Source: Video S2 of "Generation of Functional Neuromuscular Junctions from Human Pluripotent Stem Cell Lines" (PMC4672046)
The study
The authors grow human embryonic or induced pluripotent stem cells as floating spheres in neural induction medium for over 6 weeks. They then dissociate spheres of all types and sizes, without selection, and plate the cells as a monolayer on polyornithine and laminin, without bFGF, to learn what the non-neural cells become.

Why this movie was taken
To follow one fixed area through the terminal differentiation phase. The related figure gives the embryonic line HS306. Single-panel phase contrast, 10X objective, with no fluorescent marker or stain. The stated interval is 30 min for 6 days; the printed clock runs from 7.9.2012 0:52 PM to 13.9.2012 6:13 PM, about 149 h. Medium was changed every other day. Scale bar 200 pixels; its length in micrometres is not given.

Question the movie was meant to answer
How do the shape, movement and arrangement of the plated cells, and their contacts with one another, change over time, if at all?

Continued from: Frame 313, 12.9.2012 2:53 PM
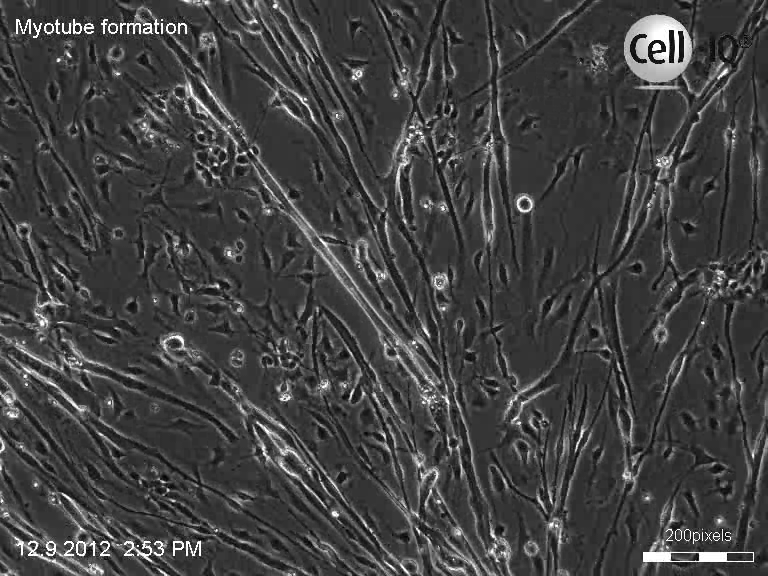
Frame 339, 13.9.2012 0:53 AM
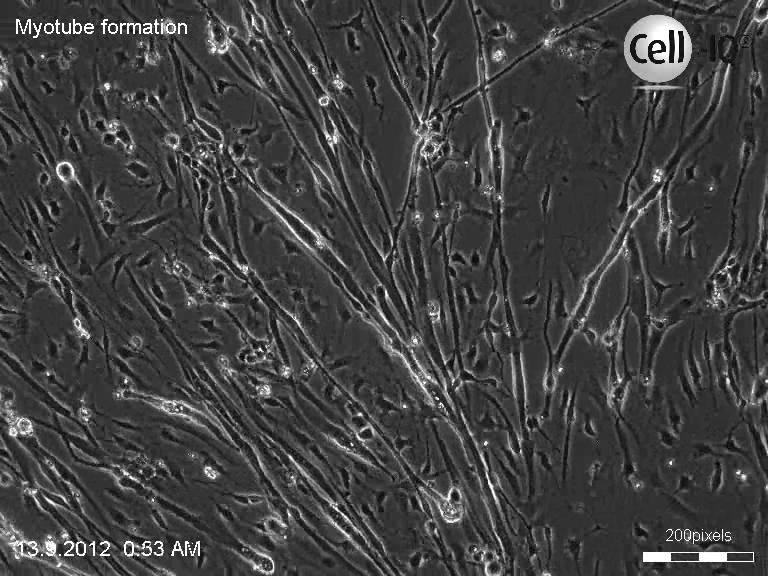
The long cells are reorganising inside the bundles while the bundles themselves endure. In the central bundle, a blunt end slides down to the anchored granular swelling by 6:21 PM. The swelling then lengthens into a granular, strand-like stretch by 0:53 AM. Fusion would look like this, but so would spreading of packed cells along a shared track. The straight body's upper bright end meanwhile tapers and draws down the bundle, so the firm anchorage I inferred did not extend to that end.

To its lower left, a long cell extends up and leftward from mid-afternoon, bows into an arch by 7:53 PM, and lies much straighter by 0:53 AM, probably because its new tip adhered and tension then took up the slack. The upper node compacts around its converging cables, and its arm again reaches the bundle.

At right, the branched cable loses its bent lower attachment by evening, leaving a thick, blunt-ended body; by 0:53 AM this appears end-on with a cell below, probably a replacement adhesion. The fan below has dispersed. Nuclei remain unresolved.

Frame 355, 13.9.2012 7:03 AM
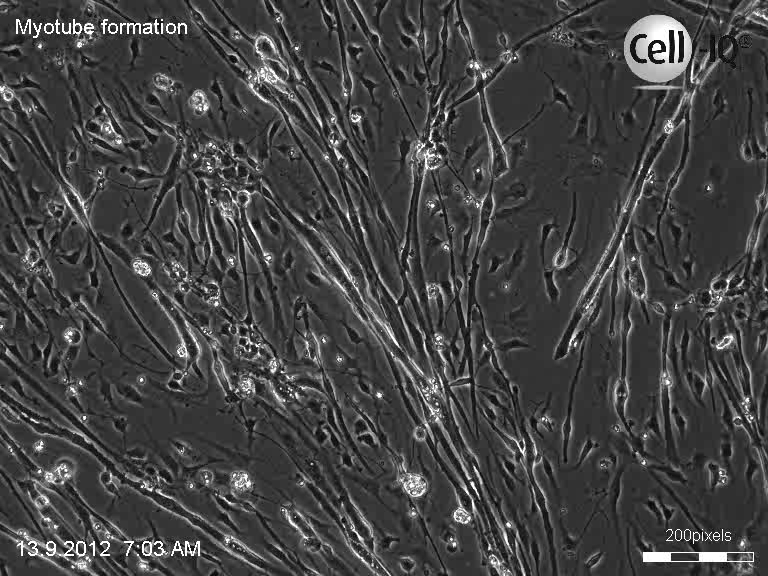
Tension now breaks one of the lower-left diagonal bundles, so the endurance I stressed at 0:53 AM does not hold for every bundle. First, the granular body branching from it loses its leftward hold, compacts against the bundle by 2:49 AM, slides down along it and ends as a rounded clump, probably a retracted or dying cell. The bundle is still continuous at 5:08 AM but has parted by 5:54 AM, leaving a widening cell-poor gap and upper ends that turn blunt, then bent. The speed suggests that junctions between end-to-end or overlapping cells failed under stored actomyosin tension, though a torn myotube is possible. The thick cable below it holds.

In the central bundle, the straight body's upper end becomes blunt and draws down its track until it blends among neighbours, while the bundle stays intact. At right, the branched cable is now one long, straight, blunt-ended body, apparently free of the cell below, so that replacement adhesion probably failed. Its even width is strongly myotube-like, but its nuclei remain uncountable.

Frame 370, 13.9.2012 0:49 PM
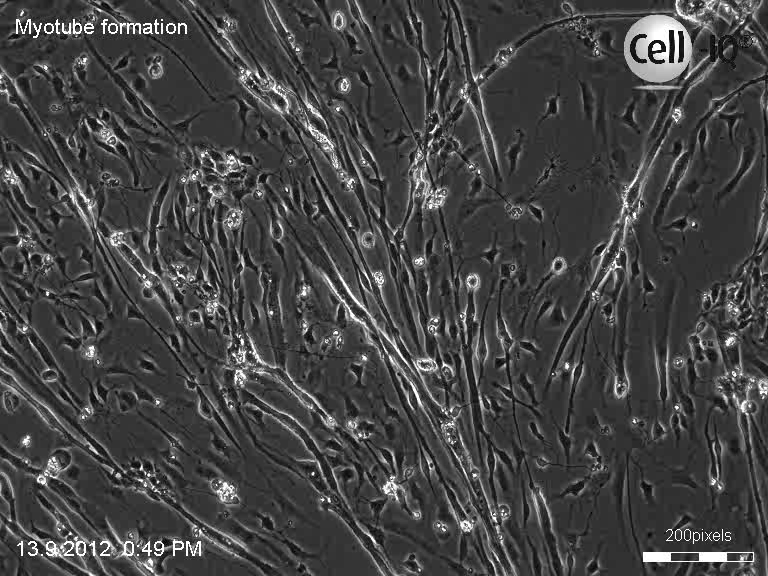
The system finds a way around one break while tension opens another. In the lower left, the torn site itself stays largely cell-poor, crossed at most by faint strands. From 7:49 AM, thick processes link the granular node to the lower bundle along the upper edge of the gap, arching at first. By 0:49 PM two long, smoother bodies run down and to the right there, one tipped with granular cells, probably because their ends adhered and pull took up the slack. The lost connection is thus bypassed by new adhesion, with no need for fusion.

At right, the blunt-ended body meets its bowed neighbour at a granular junction by 8:58 AM, with several arms fanning below. Its lower part then narrows to a taper, so the even width I called strongly myotube-like did not last. An upright strand beneath retracts to a bulbous tip.

Between 11:40 AM and 0:49 PM the strand to the right of the upper node parts, leaving a tapered upper end and, below, a rounded tip that is probably its recoiled half. The central bundle holds while granular material spreads down it. Compact refractile clumps now cover about twice the area they did at 0:53 AM; they are probably dying or contracted cells, accumulating as strands fail. Nuclei remain unresolved.

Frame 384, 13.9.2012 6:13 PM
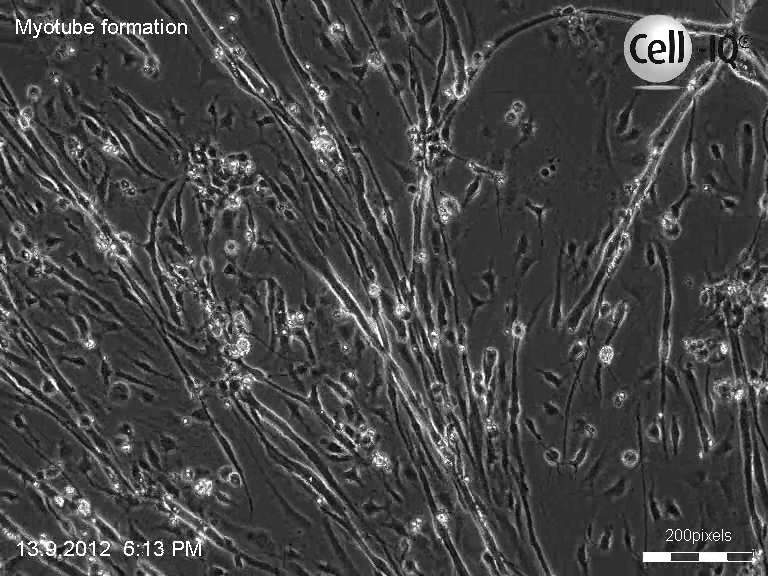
Tension and re-adhesion are still reshaping the network as filming ends. In the left diagonal bundle, a long unit lets go between 2:45 and 3:31 PM, and its swollen end draws back up its neighbours, slowing by 6:13 PM, as expected if stored actomyosin tension is released and adhesions then resist. The strand right of the upper node holds until about 5:27 PM, then shortens quickly to a tip close beneath its upper attachment in the last 46 minutes.

The lower-left bypass holds only partly: the granular-tipped body thins to a narrow process ending at a small branched cell, while the lower bodies stay long and aligned. At upper right, the arch and straight cable meet at a multi-armed junction, and the cable's lower fan has narrowed.

The central bundle endures. Over six days, then, a sparse, unoriented population became a field-wide fan of aligned, mechanically linked, myotube-like strands: about 80% of the field now lies near one common axis, although short cells remain unaligned between them. Much of the remodelling fits reversible adhesion; phase contrast alone leaves fusion and muscle identity unproven.

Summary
The plated cells turn a sparse, unoriented population into a tension-bearing fan of long strands. On 7.9.2012 at 0:52 PM they are mostly separate spindle and multipolar cells. Rounded cells drop within about 75 minutes, and attached cells increase until about 1 AM on 8.9, then level off. A minority elongates by that morning, but until 9.9 most long assemblies form and dissolve within hours. By 10.9 at 8:05 AM, long cells dominate much of the lower left in parallel bundles. Through 11.9 they link into larger cables and granular nodes, and by 12.9 alignment has spread across the field.

Adhesion and contraction probably drive this. Cells pull on shared contacts, cables straighten, and weak attachments fail. Freed ends recoil and often re-attach, as when a cord snaps back on 12.9 between 5:43 and 6:29 AM. One lower-left bundle breaks on 13.9 between 5:08 and 5:54 AM; by 0:49 PM new bodies bypass the gap, which stays mostly open. At 6:13 PM, links are still turning over within a lasting common alignment, with short, unaligned cells between the cords.

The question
The movie answers this clearly for shape, movement and arrangement, and partly for contacts. Many cells or cell assemblies become long and narrow. Field regions lying within 30 degrees of the eventual axis rise from about 36% on 8.9 (a third by chance) to 73% on 12.9 at 4:34 AM and 80% at the end. Order also rises as mouse myoblasts differentiate; blocking myosin or fusion lowers it there [PMC13594122]. Movement increasingly includes sliding along neighbours, retraction and recoil. Contacts change from mostly tip-to-tip or small groups to extensive side-by-side bundles and nodes (11.9, 11:34 PM), but many remain reversible.

The movie does not show whether contacts become fusions. On 10.9 two cells look like one strand at 6:56 AM yet lie side by side by 8:05 AM, so apparent continuity is weak evidence. The straight central body on 12.9 at 2:53 PM is strongly myotube-like, but its nuclei and membrane boundaries are unresolved. Muscle identity rests on other evidence: in the study's other film, parts of the culture make four brief, near-identical twitches while the rest stays still, as contractile cells would.

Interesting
First, released strands usually shorten quickly, then slowly (11.9, 8:52–11:34 PM; 12.9, 5:43–8:02 AM). This could mean elastic recoil followed by actomyosin contraction against residual adhesions. I am fairly sure of the tension, less of its source. Laser cutting with and without blebbistatin, imaged every few seconds, would test it.

Second, granular swellings slide along intact bundles and stall where strands converge (12.9, 8:48 AM–0:38 PM), and two granular bodies come to share one outline on 9.9 by 8:09 PM. They could be retracting cell bodies, migrating cells or grouped nuclei inside a myotube. The movement is clear; its cause is not. Mixing cells carrying two different membrane labels, plus a nuclear reporter, would separate these and detect fusion.

Third, many short cells stay unaligned, and some form compact clusters beside the central body (12.9, 2:53 PM). They could be unfused myogenic progenitors or another lineage, such as neural or fibroblast-like cells. Their persistence as a population is clear, their identity a guess. Lineage tracing, followed by staining for PAX7, MYOD, desmin and neural markers, would test it.

